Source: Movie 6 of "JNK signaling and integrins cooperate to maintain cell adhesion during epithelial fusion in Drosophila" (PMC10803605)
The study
The authors film living Drosophila embryos during dorsal closure, the stage at which the lateral epidermis of the two sides is brought together over the back of the embryo, which is at first covered by a flat extraembryonic tissue, the amnioserosa. They ask how JNK signalling and integrins relate to each other and to adhesion between these tissues.

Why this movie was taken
It is the wild-type reference for embryos in which JNK signalling is manipulated. The label reads Mys-GFP; Dau-Gal4/+: the embryo carries the Gal4 driver but no UAS transgene to be driven. Mys-GFP tags Myospheroid, an integrin beta subunit. One panel, time-lapse confocal, dorsal view, anterior left. Colour is a Fire lookup table of GFP intensity (dark blue low, through red and yellow, to white high). The printed clock runs from 00:00 to 09:48, read here as hours:minutes, which over 50 frames gives about 12 min per frame. Scale bar 30 µm.

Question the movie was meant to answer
Where is Mys-GFP found in the embryo, and does its level or distribution change over the filmed period?

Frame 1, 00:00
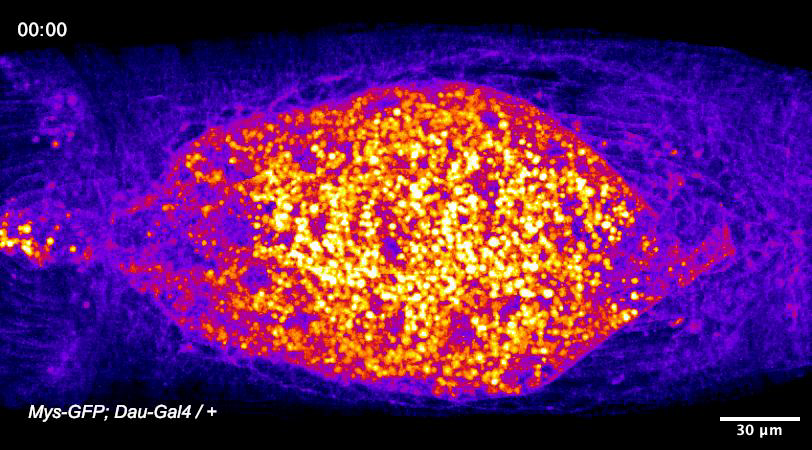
The dorsal side of this embryo is still open, with the amnioserosa spanning a gap about 120 µm wide between the two lateral epidermal sheets. Anteriorly the opening narrows to a neck, but a strip of granular tissue continues forward of it and out of view, so the front end of the hole cannot be placed. Posteriorly a labelled tongue points toward where the sheets converge, beside a dim triangle that may also be amnioserosa. From other work, closure combines apical contraction and cell loss in the amnioserosa, an actomyosin cable in the epidermal leading edge, and zippering at the canthi. JNK signalling in the leading-edge cells supports this programme. Myospheroid, the βPS integrin, pairs with alpha subunits to bind extracellular matrix; integrins help hold amnioserosa to epidermis and to the underlying yolk cell. With Gal4 but no UAS target, this embryo shows how Mys-GFP normally behaves as the hole closes.

Signal is far higher over most of the amnioserosa than in the epidermis, changing abruptly at a smooth border that is probably the leading edge, unless it is the margin of the yolk beneath. The epidermis has only weak signal, in fine lines and a slightly stronger rim near the border. Within the opening, a diffuse level is overlaid by dense round granules of 2–3 µm, strongest centrally, around darker patches that are probably amnioserosa nuclei. The granules may be integrin-bearing vesicles, but autofluorescent yolk below could contribute, so their brightness cannot all be read as integrin.

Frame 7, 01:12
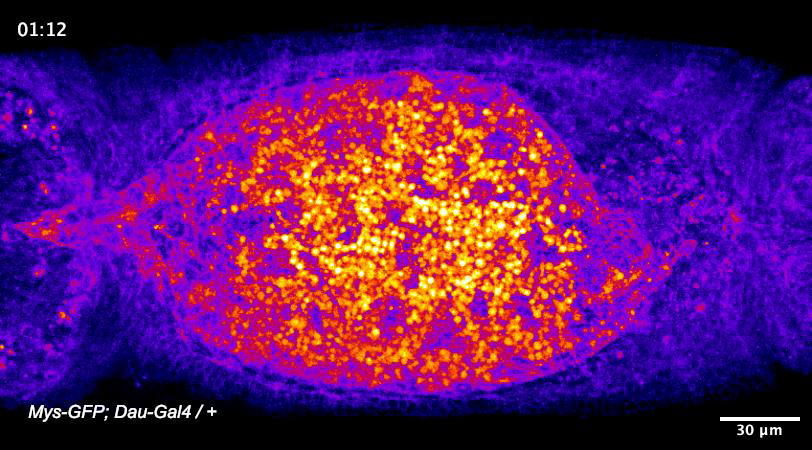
The embryo barely closes the hole over this interval. The flanks stay about 120 µm apart, and the probable posterior canthus, where the two borders converge well behind the granule-rich area, hardly moves between 00:48, when it becomes visible, and 01:12. The granule-bearing tongue in front of it still shortens by roughly 15 µm and leaves a dim triangle behind. Yolk or tissue sliding forward fits that better than zippering, since the canthus does not follow; single-cell behaviour cannot be resolved.

Anteriorly, the strongly labelled strip ahead of the neck now tapers to a point within view, so its sides have probably come together there, although tissue movement could contribute.

Mys-GFP remains much higher over the amnioserosa than in the epidermis, with no clear build-up along the leading edge. The brightest granules become fewer, and those in the anterior strip largely disappear, while diffuse signal and epidermal lines persist. Bleaching alone would not readily explain this; yolk moving away or vesicle turnover are possibilities, so it is not evidence of integrin loss.

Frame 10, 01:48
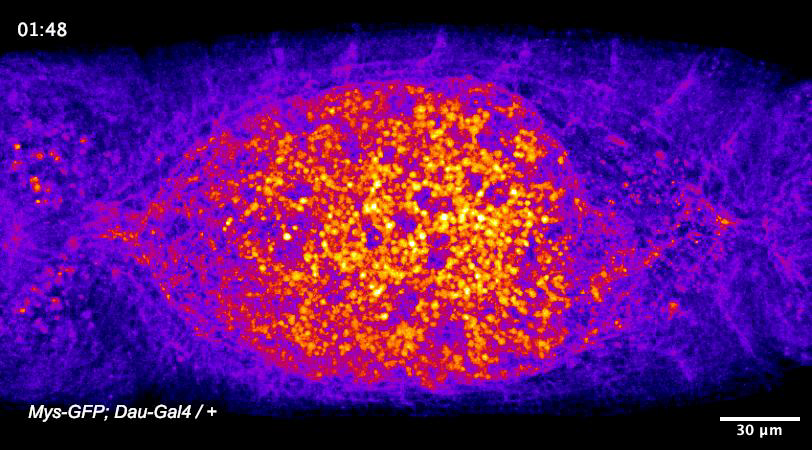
The anterior end of the opening now lies about 35 µm farther back: epidermis with weak Mys-GFP occupies the midline where the strongly labelled strip ran. Most of this happened within the first 12 minutes, after which the anterior canthus barely moved. That seems too fast for steady zippering alone; head epidermis probably moved over the strip, or the strip sank from view. The flanks have closed by only about 5 µm.

Posteriorly the canthus comes forward by only about 4 µm, but a point of Mys-GFP forms at its apex, the first sign of integrin gathering where epidermis meets amnioserosa. The triangle in front of it stays dim. It could be amnioserosa with little yolk beneath, which would favour a yolk contribution to the granules.

In the lateral epidermis, Mys-GFP becomes clearer in short lines across the flank, about 30 µm apart. This segment-like spacing suggests integrin gathering at forming muscle attachments, as known from other work, although deepening segmental grooves could look similar. The amnioserosa remains much brighter than the epidermis.

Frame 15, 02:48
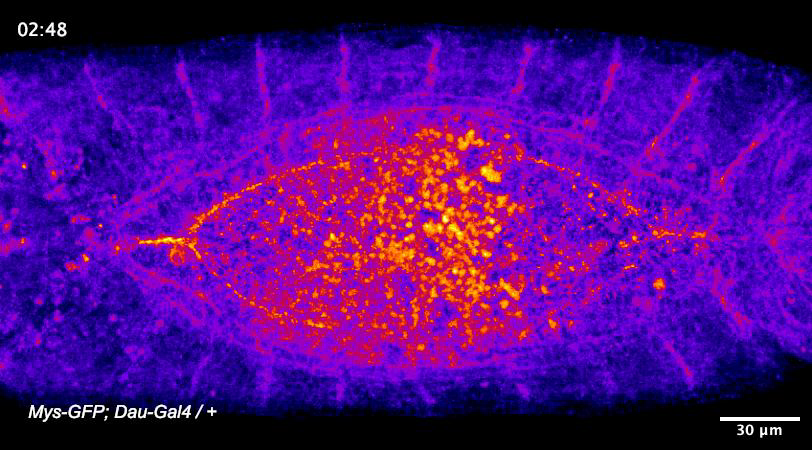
The epidermis is now zippering from both ends, and Mys-GFP concentrates where it meets the amnioserosa. At the anterior canthus a short bright midline seam grows to about 18 µm, with its fork about 20 µm farther back; the seam's front end also shifts back, so tissue movement accounts for much of this. Posteriorly a similar seam forms and the fork comes forward by roughly 25 µm.

From the forks, a thin Mys-GFP line spreads along both borders, strongest anteriorly and still patchy on the flanks. Integrin is probably gathering at the epidermis–amnioserosa contact, though stacked membranes could add signal. This line encloses a gap only about 65 µm wide, while granular signal extends beyond it, so epidermis probably overlies peripheral amnioserosa or yolk, and the outer limit of the granules does not mark the leading edge at this stage.

At 02:12 a very bright body appears within the amnioserosa, breaks into ring-like remnants by 02:24 and is gone at 02:36. It may be a cell dying or delaminating, as happens during closure in other studies, but no death marker is present. Segmental lines in the flanks strengthen and lengthen, favouring developing muscle attachments. Granules fade, least in the posterior centre, again possibly as yolk withdraws.

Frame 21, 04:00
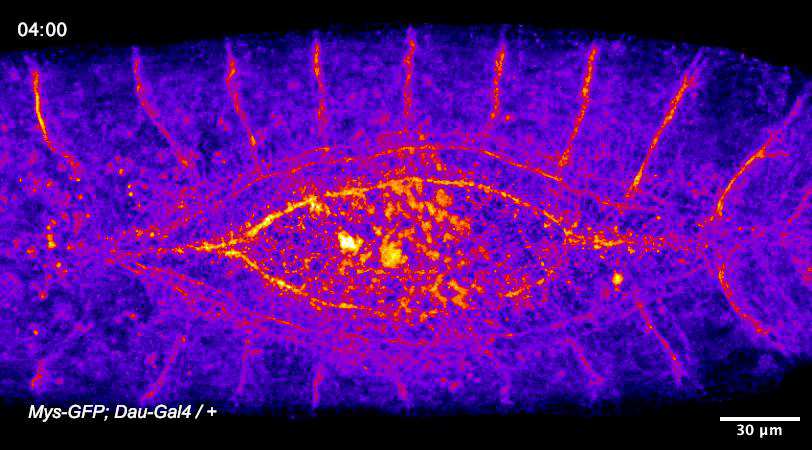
The two epidermal sheets keep zippering, and Mys-GFP builds up into an almost continuous line where they meet the amnioserosa. The gap shortens from about 175 to 125 µm and narrows from about 65 to 50 µm. The anterior fork moves back by roughly 20 µm although the neighbouring flank segments drift forward, so tissue drift cannot explain it. The posterior fork advances about 32 µm, around 40% of it in the final 12 minutes; some of that may be drift.

The border fills in from the anterior canthus, earlier and more strongly on one side than the other. Integrin is probably being recruited or compacted at this contact. Fainter lines 10–13 µm outside it also sharpen, perhaps heart precursors beneath the epidermis. The strengthening segmental lines further support muscle attachment.

Granules thin out and merge into clumps, possibly yolk or internalised cells; one clump persists in the centre, and another bright body appears beside it at 04:00. The central and anterior amnioserosa nevertheless still reads almost twice as bright as the epidermis, much as at 02:48. Only its granule-poor posterior part comes close to the epidermal level. Mys-GFP over the amnioserosa is therefore roughly sustained while the border strengthens, although clumps contribute to that reading.

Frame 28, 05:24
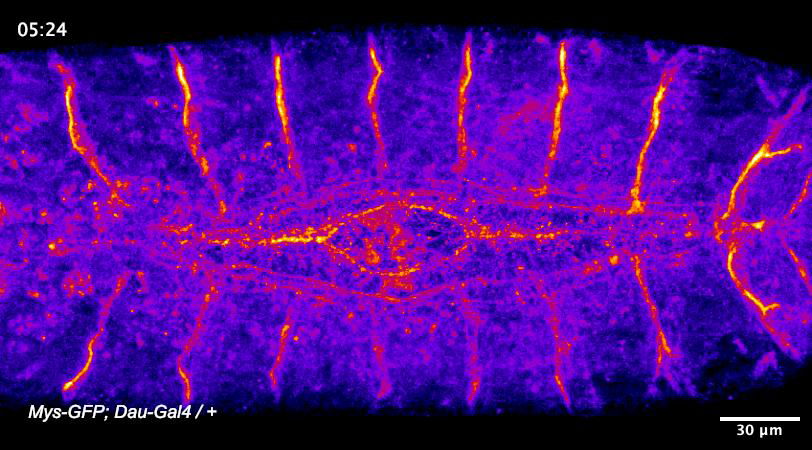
The epidermis is now closing steadily from both canthi, and the gap falls from about 125 × 50 µm to 53 × 27 µm. All the segments drift forward, most at the front, possibly with head involution. Measured against them, the anterior fork has zippered back about 50 µm and the posterior fork forward about 30 µm. Segmental lines from the two flanks lie roughly in register across the seam, so sides are joining at matching levels.

Mys-GFP stays strongest in the anterior seam, just ahead of its fork, where the sheets have most recently joined. The border around the gap peaks near 04:12 and then dims by about a fifth, but it can still be followed almost all the way round, beaded in places. Integrin thus remains at this contact while the amnioserosa it borders is lost or internalised; the last clumps shrink and disperse.

The outer lines converge too, from about 70 to 40 µm apart at mid-embryo, yet stay separate where epidermis has already met. That strengthens the case for deeper heart precursors; in other embryos βPS concentrates on the leading edge of migrating cardioblasts (PMC3305622). Segmental lines brighten on both flanks while the border dims, so muscle attachments are probably accumulating integrin; uniform bleaching cannot explain both.

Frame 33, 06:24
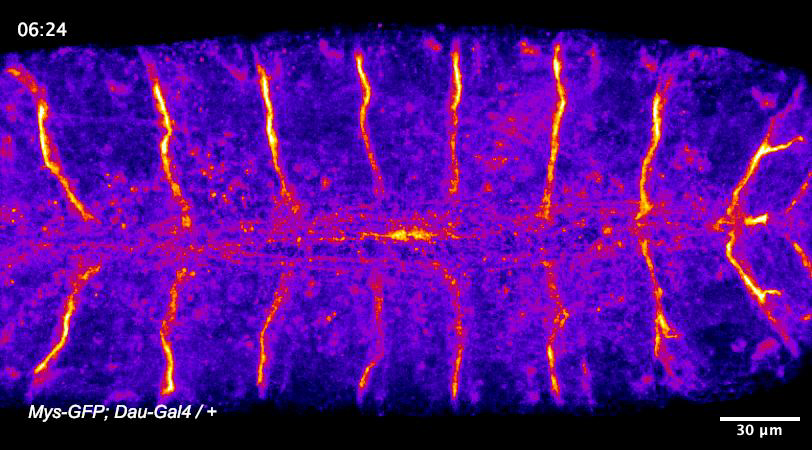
The two epidermal sheets finish closing the dorsal hole. The gap shrinks from about 53 × 27 µm to roughly 30 × 14 µm by 05:48, only a slit about 5 µm wide remains at 06:00, and none can be resolved at 06:12. The last stretch closes quickly along its length, probably as the two leading edges engaged while the remaining amnioserosa sank inside.

Mys-GFP stays on the border until it closes, then compacts into a bright midline streak, about 20 µm at its core, where the hole last stood, while the older anterior seam dims. Integrin enrichment is therefore probably transient, marking the newest contact; compacted amnioserosa beneath the seam could give the same signal.

The outer lines close in from about 40 to just over 20 µm apart at mid-embryo by 06:00, so most of their approach accompanies closure, and they change little by 06:24. Still separate beneath joined epidermis, they fit heart precursors travelling with the epidermis above them. Segmental lines brighten, proportionally most on the initially weaker flank, and become more continuous toward the midline, consistent with integrin still accumulating at maturing muscle attachments.

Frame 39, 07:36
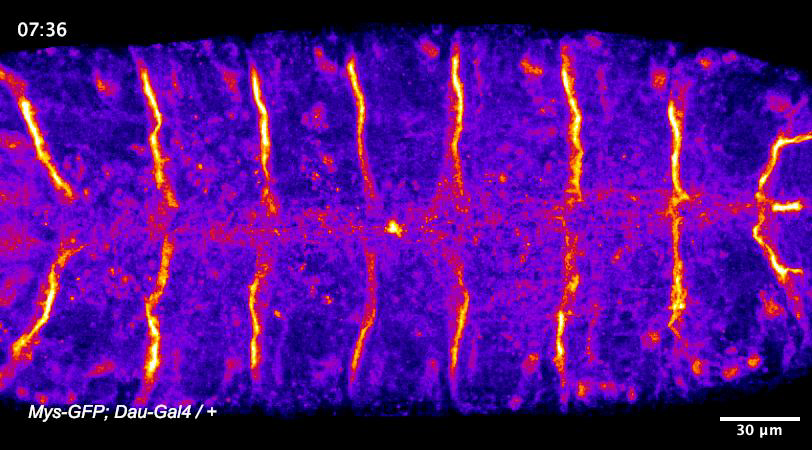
The epidermis stays sealed, and Mys-GFP at the last closure site condenses from a streak roughly 20 µm long into a 6 µm spot, mostly by 07:00, after which the spot persists. Such compaction suits a remnant of internalised amnioserosa or a last cluster of integrin contacts better than simple dispersal, though neither can be identified here. Along the rest of the seam Mys-GFP stays low, supporting transient enrichment during closure.

The embryo also makes its first brief movements. At 06:36 an anterior segmental line is kinked; at 07:00 the lines of that flank have outer ends 3–12 µm nearer the midline, recovering by 07:12; and at 07:24 the midline is displaced by about 9 µm, largely reversed 12 minutes later. Early muscle twitches or rolling would fit; muscle shortening itself is not seen.

Muscle attachments probably keep accumulating integrin: segmental lines become brighter, most clearly on the flank that lagged. Near the posterior end one pair becomes continuous across the midline, while the most anterior pair remains separate. The segments also spread along the body axis, by about 15 µm overall, with posterior ones moving back and anterior ones forward.

The outer lines fade into a diffuse midline band about 15 µm wide, as expected if heart precursors meet or sink, but they are no longer resolved well enough to decide.

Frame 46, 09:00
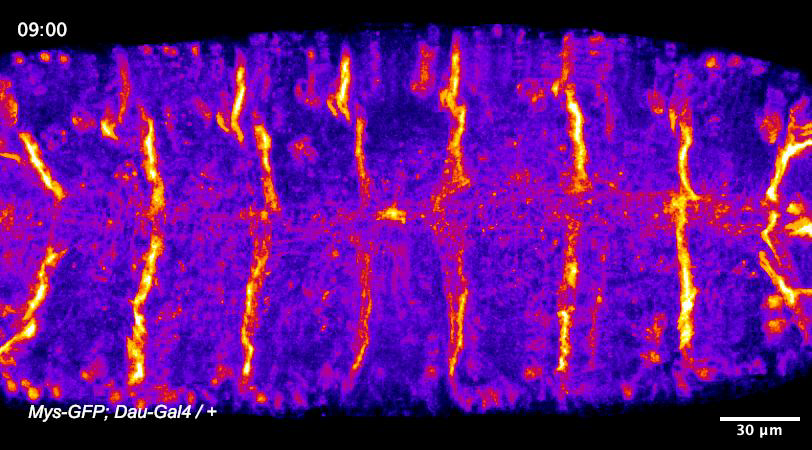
The embryo moves repeatedly, probably because its muscles are contracting. At 07:48 the closure-site spot appears twice, about 7 µm apart, and is single again at 08:00. At 08:24 the lines on one flank shift inward by about 2–8 µm, as at 07:00, and recover by 08:36. At 09:00 the midline swings by about 10 µm and that flank's lines break into offset pieces. The lateral pieces lie up to about 9 µm forward of their dorsal continuations, less toward the posterior, while most lines on the other flank stay whole. Such brief, reversible displacement fits twitching or rolling. The doubled spot shows that tissue can shift while one confocal stack is recorded, so the breaks are probably imaging offsets rather than torn attachments.

Between movements Mys-GFP stays concentrated in the segmental lines. It strengthens most in a posterior pair, now bright across the midline, and the gap in a more anterior pair narrows, so attachments probably still mature. Groups of about three round spots per segment become clearer at the flank margins; they may be tips of lateral muscles, exposed partly by rolling.

The spot at the closure site lengthens slightly along the midline, from about 6 to 10 µm, so this remnant or contact cluster is fairly stable, and the seam shows no renewed enrichment.

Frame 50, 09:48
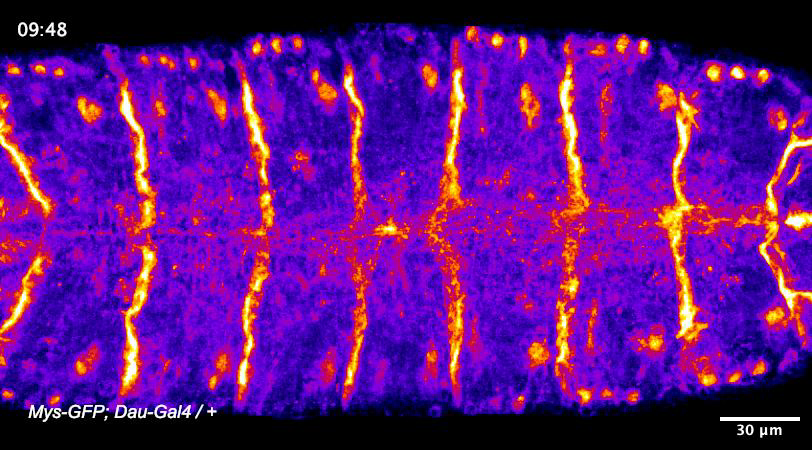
The muscles probably keep twitching, and their attachments hold. The flank whose lines looked broken at 09:00 is whole at 09:12, when the opposite flank's anterior lines are offset by about 6 µm; these rejoin by 09:24. The breaks sit at similar distances from the midline and the midline itself rocks by 4–10 µm, which favours movement during the stack over tearing.

Between movements, segmental Mys-GFP remains strong and nearly continuous. The patch where a posterior pair meets broadens slightly, and the anteriormost pair stays separate. Triplets of round spots are now clear on both flanks, so rolling alone cannot explain them; they may be dorsal tips of lateral transverse muscles, which are grouped similarly in known anatomy.

The closure-site spot persists, without renewed seam enrichment. Over the movie, the most secure Mys-GFP change is from transient enrichment at the epidermis–amnioserosa border to lasting accumulation at probable muscle attachments. Early granular brightness remains ambiguous because of yolk.

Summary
The embryo closes its dorsal hole by joining two epidermal sheets over the amnioserosa, while Mys-GFP, the βPS integrin, shifts from the closing tissues to probable muscle attachments. At 00:00 the amnioserosa spans a gap about 120 µm wide and carries strong granular signal, part of which may be yolk autofluorescence. By 02:48 the epidermis is zippering from both canthi, and by 04:00 Mys-GFP forms a nearly continuous line where epidermis meets amnioserosa. Probably integrin gathers there to hold the tissues together, as known from other work. The gap shrinks to 53 × 27 µm at 05:24, when segments of the two flanks lie in register, is a slit at 06:00 and is no longer resolved at 06:12. The border dims modestly after about 04:12 but lasts until closure; the seam then fades, leaving one spot at the last closure site. Meanwhile the flanks gain segmental Mys-GFP lines, faint at 01:48 and strong from 05:24, probably muscle attachments. From about 07:00 brief, reversible displacements suggest that muscles twitch and their attachments hold.

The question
The movie answers this partly. Mys-GFP is found over the amnioserosa (from 00:00 until late closure), at the epidermis–amnioserosa border and fresh seam (02:12 to 06:24), and in segmental lines and lateral spots (05:24 to 09:48). Its distribution clearly changes: border enrichment ends with closure, whereas segmental signal rises and lasts. These opposite trends cannot both come from uniform bleaching or gain. Over the amnioserosa the signal falls during the first two hours, then holds at nearly twice the epidermal level centrally and anteriorly until 04:00 and stays above it there at 05:24. How much of that is integrin is not settled, because granules may include yolk and the tissue contracts and sinks. Total integrin cannot be judged from this one embryo, and it cannot show by itself whether JNK controls any of this.

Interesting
1. Mys-GFP at the closure site condenses into a spot about 6 µm long at 07:00 that persists to 09:48, lengthening to about 12 µm. It could be an amnioserosa remnant or a last cluster of integrin contacts. I am sure it persists, but not what it is. An amnioserosa membrane marker with a death reporter, viewed in depth, would tell.

2. Segmental lines brighten earlier on one flank (05:24); the other catches up in part but stays dimmer to the end. Attachments may mature unevenly, but tilt or depth could cause this; my confidence is low. Several embryos, with a muscle marker and a second membrane label for normalisation, would test it.

3. Faint lines outside the border converge from about 70 µm apart at 04:12 to 40 µm at 05:24 and just over 20 µm as the hole closes, then blur into a midline band. They are possibly heart precursors, since βPS marks the leading edge of migrating cardioblasts (PMC3305622), which I hold with moderate confidence. Most of the approach keeps pace with the epidermis, so it may be passive. Co-imaging a cardioblast reporter such as Hand or tinman would identify them, and blocking epidermal closure would show whether their convergence depends on it.

